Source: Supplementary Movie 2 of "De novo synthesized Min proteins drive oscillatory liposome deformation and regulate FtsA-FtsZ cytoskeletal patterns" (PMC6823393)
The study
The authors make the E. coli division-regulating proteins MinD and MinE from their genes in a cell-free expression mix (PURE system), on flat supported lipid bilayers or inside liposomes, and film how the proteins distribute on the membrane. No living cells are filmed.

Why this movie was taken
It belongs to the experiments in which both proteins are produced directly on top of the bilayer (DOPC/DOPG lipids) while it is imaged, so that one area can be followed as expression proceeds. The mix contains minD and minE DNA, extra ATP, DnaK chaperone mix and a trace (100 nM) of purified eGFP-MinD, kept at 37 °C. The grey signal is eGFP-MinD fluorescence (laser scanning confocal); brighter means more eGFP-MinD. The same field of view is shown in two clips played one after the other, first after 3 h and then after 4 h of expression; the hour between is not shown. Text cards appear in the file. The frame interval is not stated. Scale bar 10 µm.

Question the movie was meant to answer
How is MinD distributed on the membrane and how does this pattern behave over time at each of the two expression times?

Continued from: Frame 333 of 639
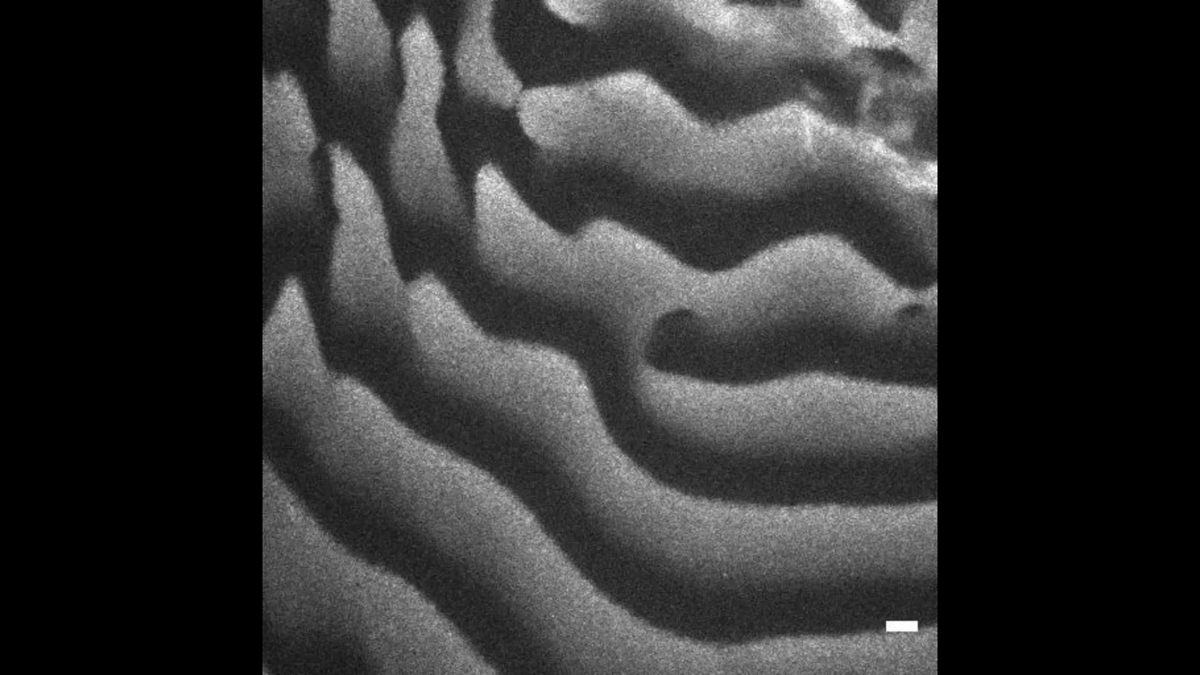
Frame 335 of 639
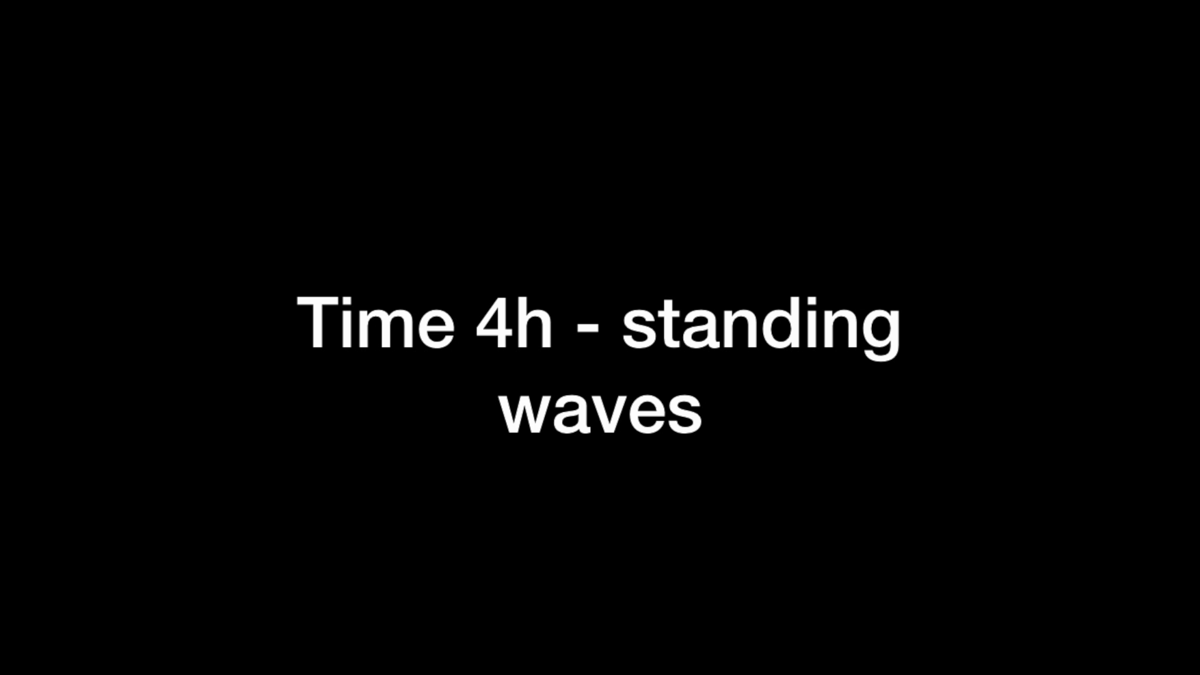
The Min proteins are out of sight again: the 3 h clip has ended with MinD bands still travelling and the new bridge still intact, so its fate is unknown. The card moves to the same membrane at 4 h and gives the authors' label, "standing waves"; the switch itself happens in the unfilmed hour.

If the label holds, MinD-rich zones should fill and empty in place while neighbouring zones do the opposite, with no band advancing steadily across the membrane. MinD would then bind a zone as MinE clears the one beside it, closer to the pole-to-pole alternation in a cell.

Continued synthesis, by raising protein amounts or shifting the MinE:MinD ratio, is a plausible cause, but ageing of the mix, such as ATP loss, could also contribute. Because the eGFP-MinD tracer is fixed while unlabelled MinD probably increases, brightness cannot simply be compared between clips as total MinD.

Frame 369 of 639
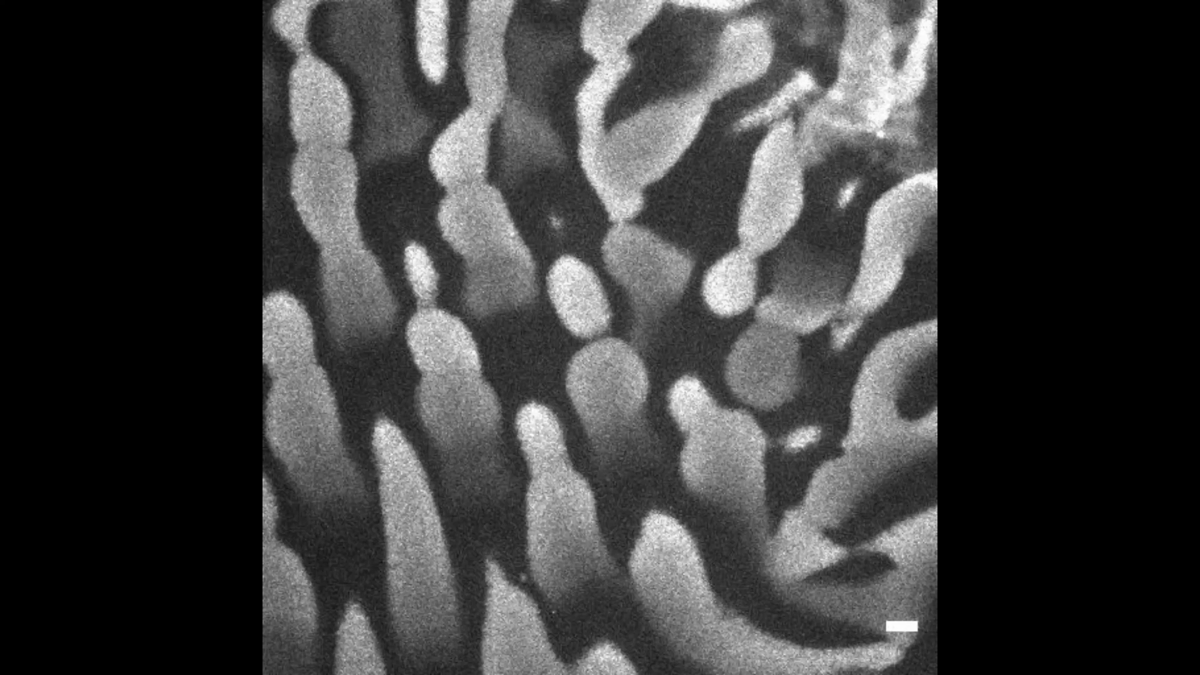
MinD has changed its organisation on the bilayer by 4 h: the long, continuous bands have given way to shorter zones, many of them lobed, pinched into beads or isolated as small ovals. The Min cycle still supports strong patterning, so ATP and both proteins have not run out.

Along several chains, eGFP-MinD falls in steps, with a constriction or clear border between brighter and dimmer segments. Neighbouring segments were therefore probably filled or emptied at different times, as if MinD binds one patch of membrane at a time rather than along a steadily advancing front. Near the top, faint zones lie between bright columns. They could be filling as their neighbours prepare to empty, as alternation would require, or simply be late in release.

Some direction remains: many lower zones keep a sharp outline at one end and fade gradually at the other. This one frame shows a new pattern but cannot establish standing waves; zones must be seen exchanging MinD in place.

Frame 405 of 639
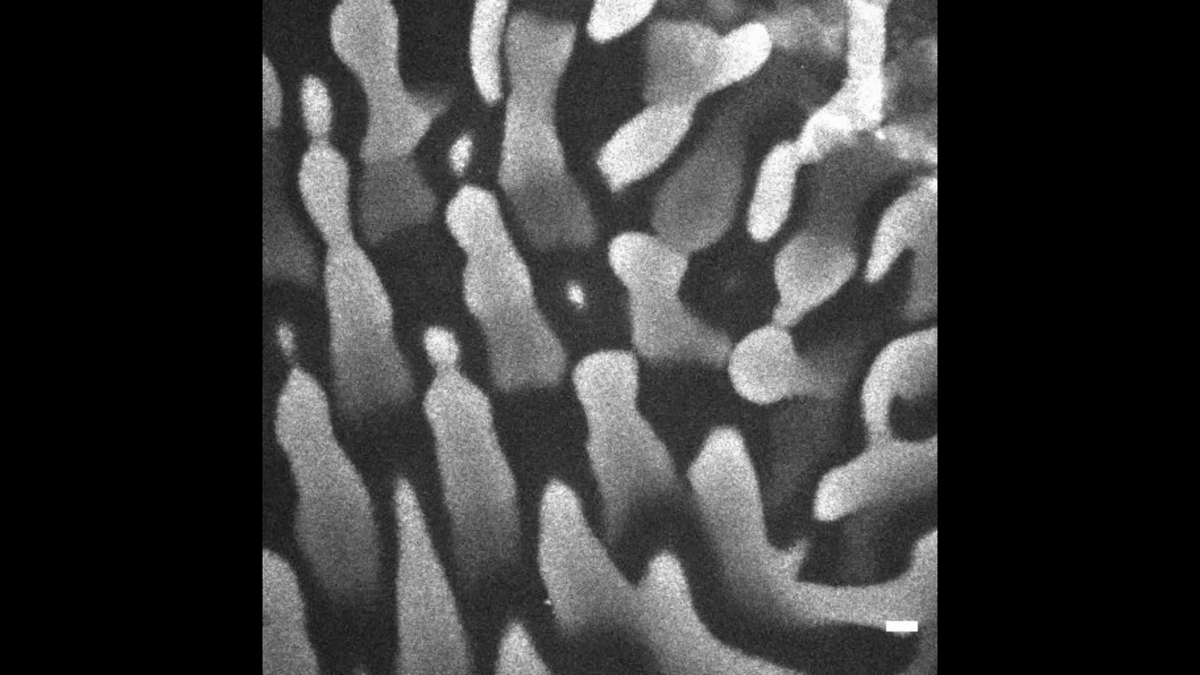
MinD is now filling and emptying discrete membrane zones in place over much of the field, the first direct support for standing-wave behaviour at 4 h. Isolated ovals shrink around nearly fixed centres: one bead pinches off its chain and disappears, and another oval is reduced to a speck. Meanwhile, a round zone nearby and the faint zones near the top brighten with little displacement. Where one small MinD spot vanished, faint eGFP-MinD later reappears, so that membrane soon becomes able to bind again.

Filling and emptying differ. MinD appears across a broad, dim zone that then brightens, suggesting cooperative binding over the whole area. Loss instead eats inward from the edges while the remaining core stays bright, consistent with MinE concentrating at the border.

The switch is incomplete. Several chains gain new dim segments as blocks at their diffuse ends while their sharp ends erode, so they advance in steps. Lower fingers still travel, with some tips retreating almost 20 µm. Standing and travelling behaviour therefore coexist on this bilayer.

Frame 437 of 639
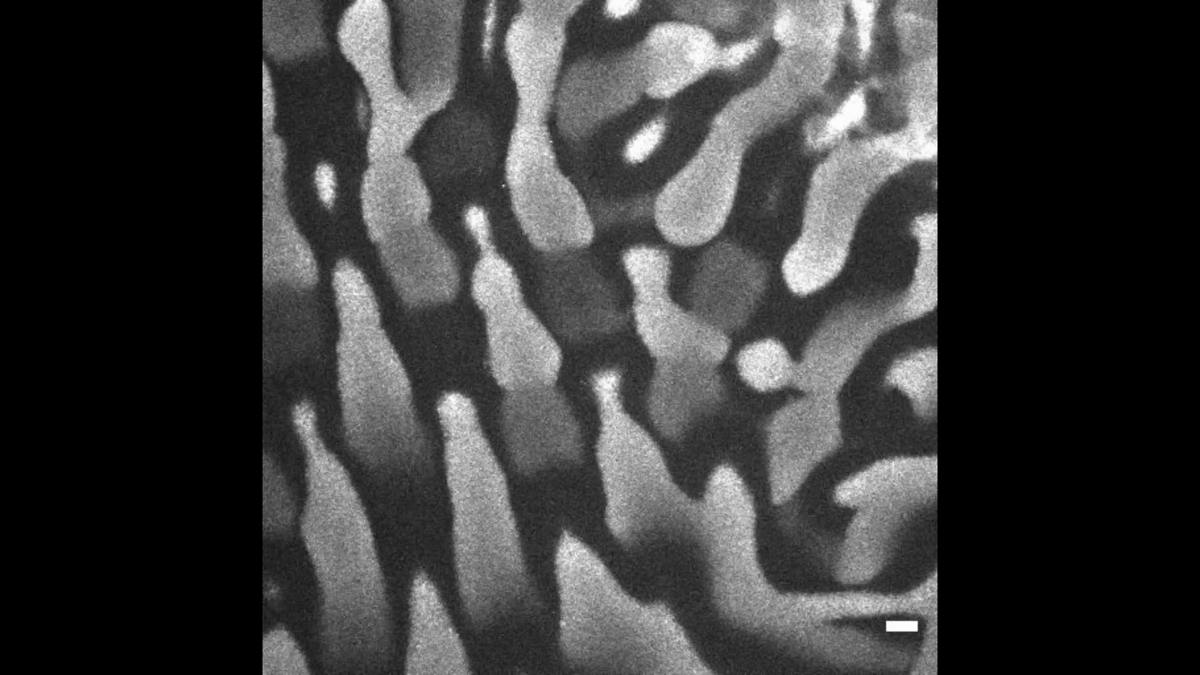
MinD is now alternating between neighbouring zones. A bright finger beside the irregular patch narrows from its sides to a sliver and almost vanishes, while the zones flanking it brighten with little displacement. MinE is probably releasing MinD from the finger, and ATP-reloaded MinD can rebind nearby, although the frames cannot show where individual molecules go.

Emptied membrane also refills in place. Two small MinD remnants disappear, and about 15-20 frames later, dim zones cover both sites. The delay suggests that residual MinE must clear before MinD can accumulate again. In a MinD-poor gap near the centre, a squarish zone roughly 25 µm across appears almost uniformly, then brightens with a nearly fixed outline, its shape perhaps set by release around its neighbours.

Chains still advance in blocks: trailing beads erode and vanish while dim blocks appear at the opposite ends. Lower finger tips retreat about 17-30 µm, so travelling behaviour persists there.

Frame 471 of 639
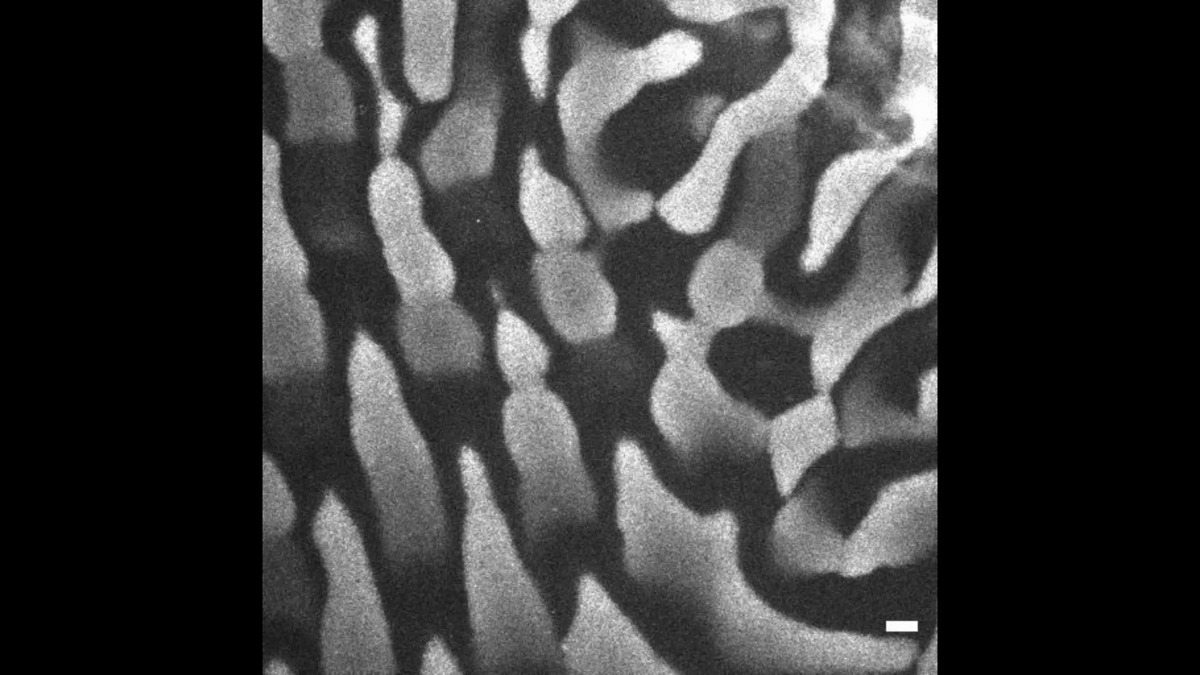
MinD now follows a fill-and-empty cycle in fixed blocks of membrane. The squarish central zone and its rounded neighbour both brighten strongly with little displacement, while two isolated ovals shrink inward around nearly fixed centres and vanish. A new dim zone fills between two bright fingers near the irregular patch as those fingers narrow, another case of alternation.

The constrictions between chain segments also stay put while brightness changes on either side. Probably MinE at each block's border limits the spread of MinD, so the next block nucleates beyond the seam instead of growing from it. One long column pinches at a waist, breaks, and opens a gap of about 15 µm; its isolated lower segment then erodes from the cut end.

Chains thus still progress block by block: faint MinD is appearing beyond the brightened central zone. Lower fingers remain smoothly graded and their tips retreat about 15-28 µm, so MinD still travels along each finger. Yet fingers side by side are out of step across MinD-poor borders that hardly move, so this region travels lengthwise but alternates crosswise.

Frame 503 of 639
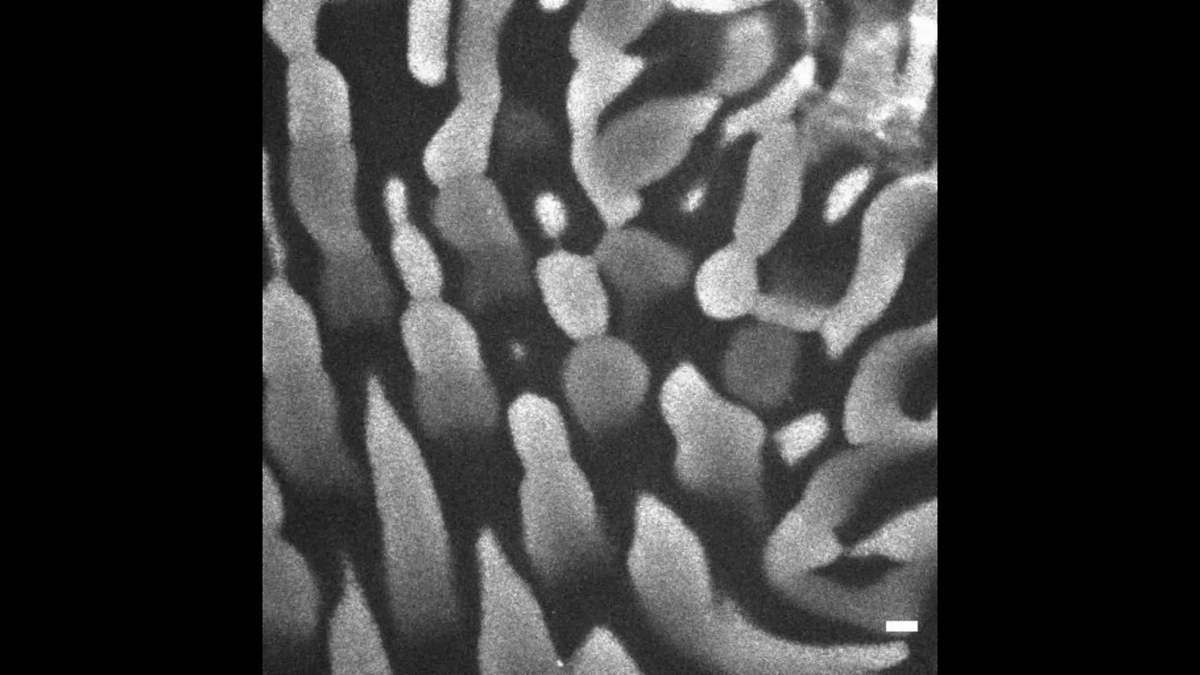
MinD now fills the pockets its neighbours had enclosed, as those neighbours empty. The pocket below the rounded zone stays MinD-poor until the neck on its border has broken; a few frames later eGFP-MinD appears across it as a dim disc about 23 µm wide. A dim leaf-shaped zone likewise fills inside the C-shaped band while the band's arm erodes away. Probably MinE keeps a pocket clear until it has been spent or has diffused off, whereupon MinD rebinds almost everywhere at once.

Alternation repeats beside the irregular patch: the zone between two bright fingers brightens in place as one finger thins, snaps at its waist and leaves a speck, and the other shrinks to an oval. Growth and loss overlap within one zone: the rounded zone brightens while its rim contracts from about 24 to 19 µm, so MinD apparently still accumulates in the core as MinE strips the edge.

The faint MinD beyond the central zone has become a round block. Lower finger tips still retreat about 15-26 µm, so both modes persist.

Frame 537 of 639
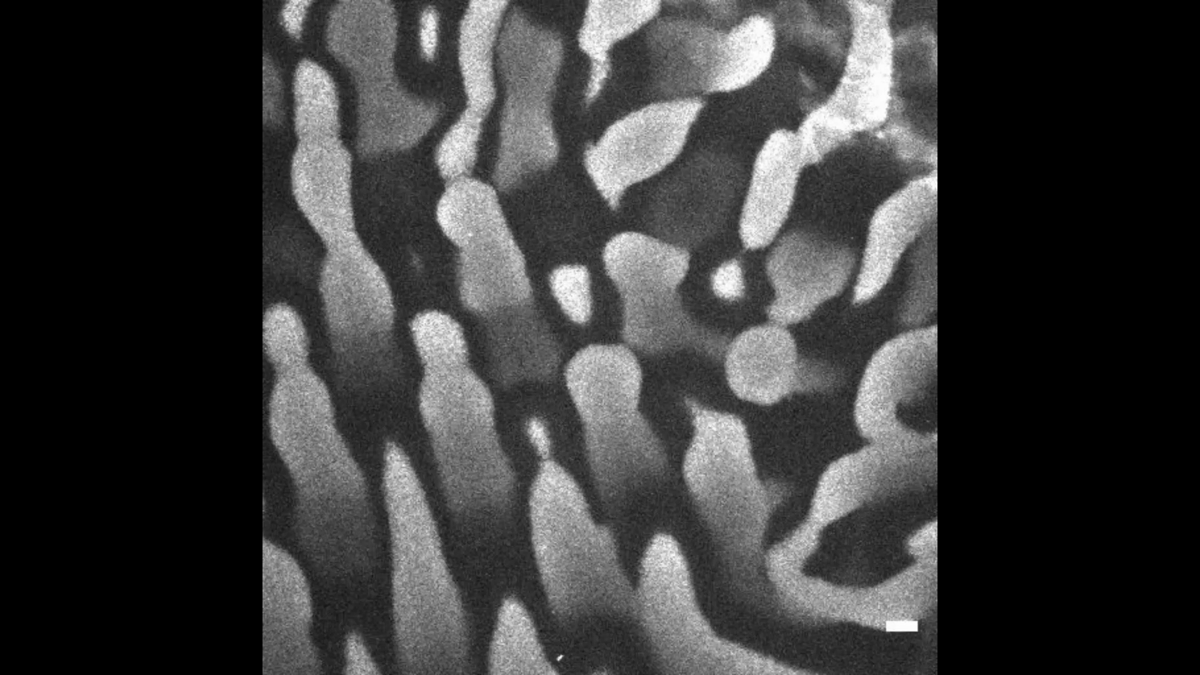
MinD has now completed one full cycle in this clip: by about frame 517 the whole field, lower fingers included, nearly repeats its layout at frame 369, so membrane spots fill and empty about every 148 frames and recovery of emptied membrane is a regular step. The speck right of the leaf-shaped zone vanishes early; about 20 frames later, a dim zone roughly 27 µm wide covers its site, probably once residual MinE there has fallen low enough for MinD to rebind.

The zones that filled last now brighten with little displacement: the 23 µm disc keeps its outline, and the leaf survives as an island after the C-shaped arm around it erodes. Their older neighbours empty, the rounded zone shrinking to about 10 µm. The bar below it is cut at both ends, yet its middle joins the newly filling pocket, so MinD can change partners here as well.

Near the top, two long dim zones fill between columns almost at once while the adjacent finger thins to a sliver. Chains still lose beads behind and gain dim blocks ahead. Lower finger tips retreat about 14-24 µm, so travelling behaviour persists, although one finger now pinches off a small bead.

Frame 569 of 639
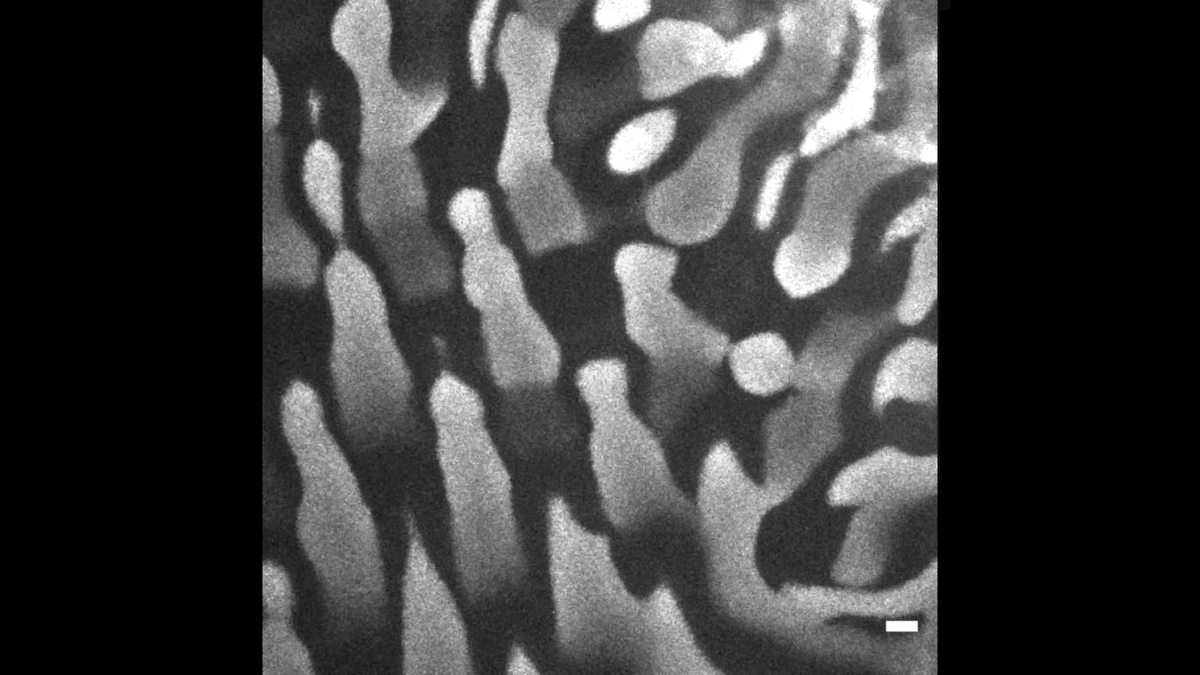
MinD keeps handing membrane between neighbouring zones, and the disc now repeats the rounded zone's sequence, brightening while its rim shrinks from about 23 to 20 µm. The last remnant of that rounded zone vanishes within about 20 frames, but its site stays MinD-poor, consistent with the suggested wait for residual MinE to fall.

The 27 µm zone brightens in place and extends into a long strip reaching the irregular patch, as the leaf shrinks to an oval and the finger beside it to a sliver. Its border becomes brighter than its centre, perhaps because MinD-ATP arrives more readily from solution above the adjacent empty membrane.

At the lower right, the band's thin neck breaks and its arm retracts. Dim zones fill on both sides of the former connection, one joining the neighbouring finger, so rebinding again rewires the pattern.

Chains still add blocks ahead and lose beads behind. Several lower tips retreat 17-24 µm; some now shed beads, so stepwise loss and travelling behaviour mix there.

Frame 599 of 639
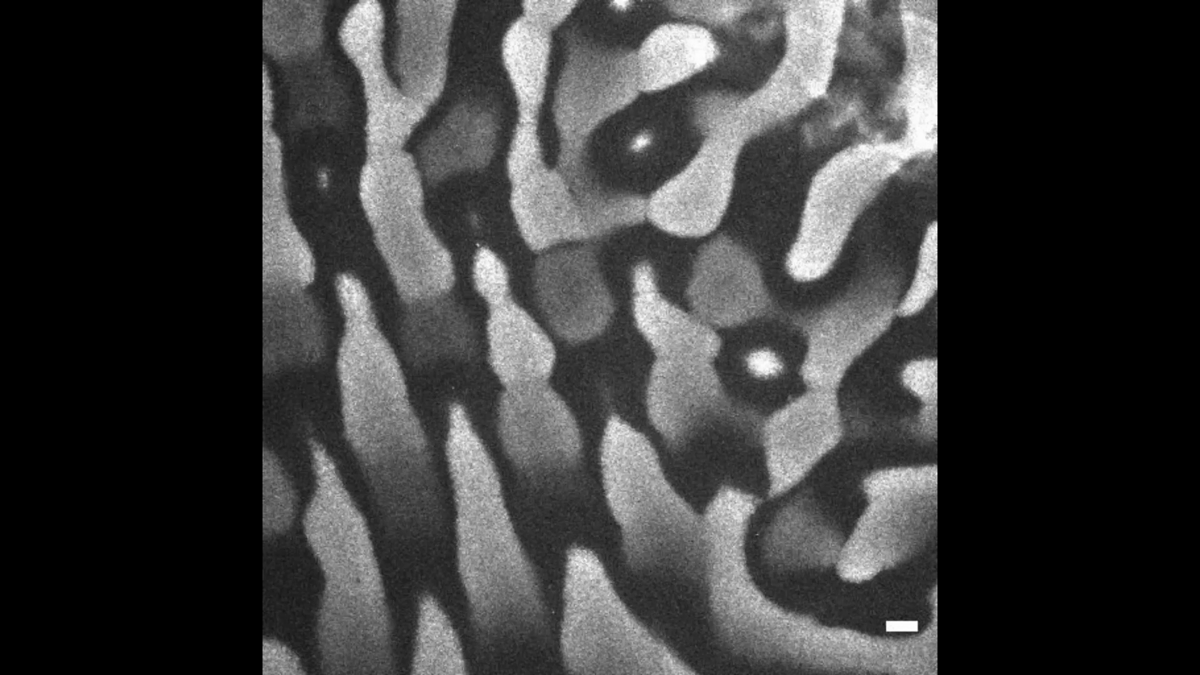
MinD now returns to the site of the former rounded zone, about 148 frames after it last refilled there, so filling, erosion, a MinD-poor pause and refilling recur on the same membrane. eGFP-MinD rises faintly across much of the gap, then brightens as a zone about 25 µm wide with a nearly fixed outline. This fits the idea that MinD must wait for residual MinE to fall, though MinE is not seen.

The adjoining disc meanwhile shrinks to about 10 µm around a fixed centre, fastest near the end, probably because MinE reaches the small core from all sides. The leaf becomes a speck inside a MinD-poor ring, as MinD fills membrane beyond that ring. The sliver beside it vanishes, and the irregular patch partly clears into its mesh again.

More dim blocks fill gaps between chains. At the lower right, the thin strand beside the pocket dissolves while a dim zone appears within the pocket. Lower finger tips still retreat, by about 8-25 µm, so travelling behaviour persists.

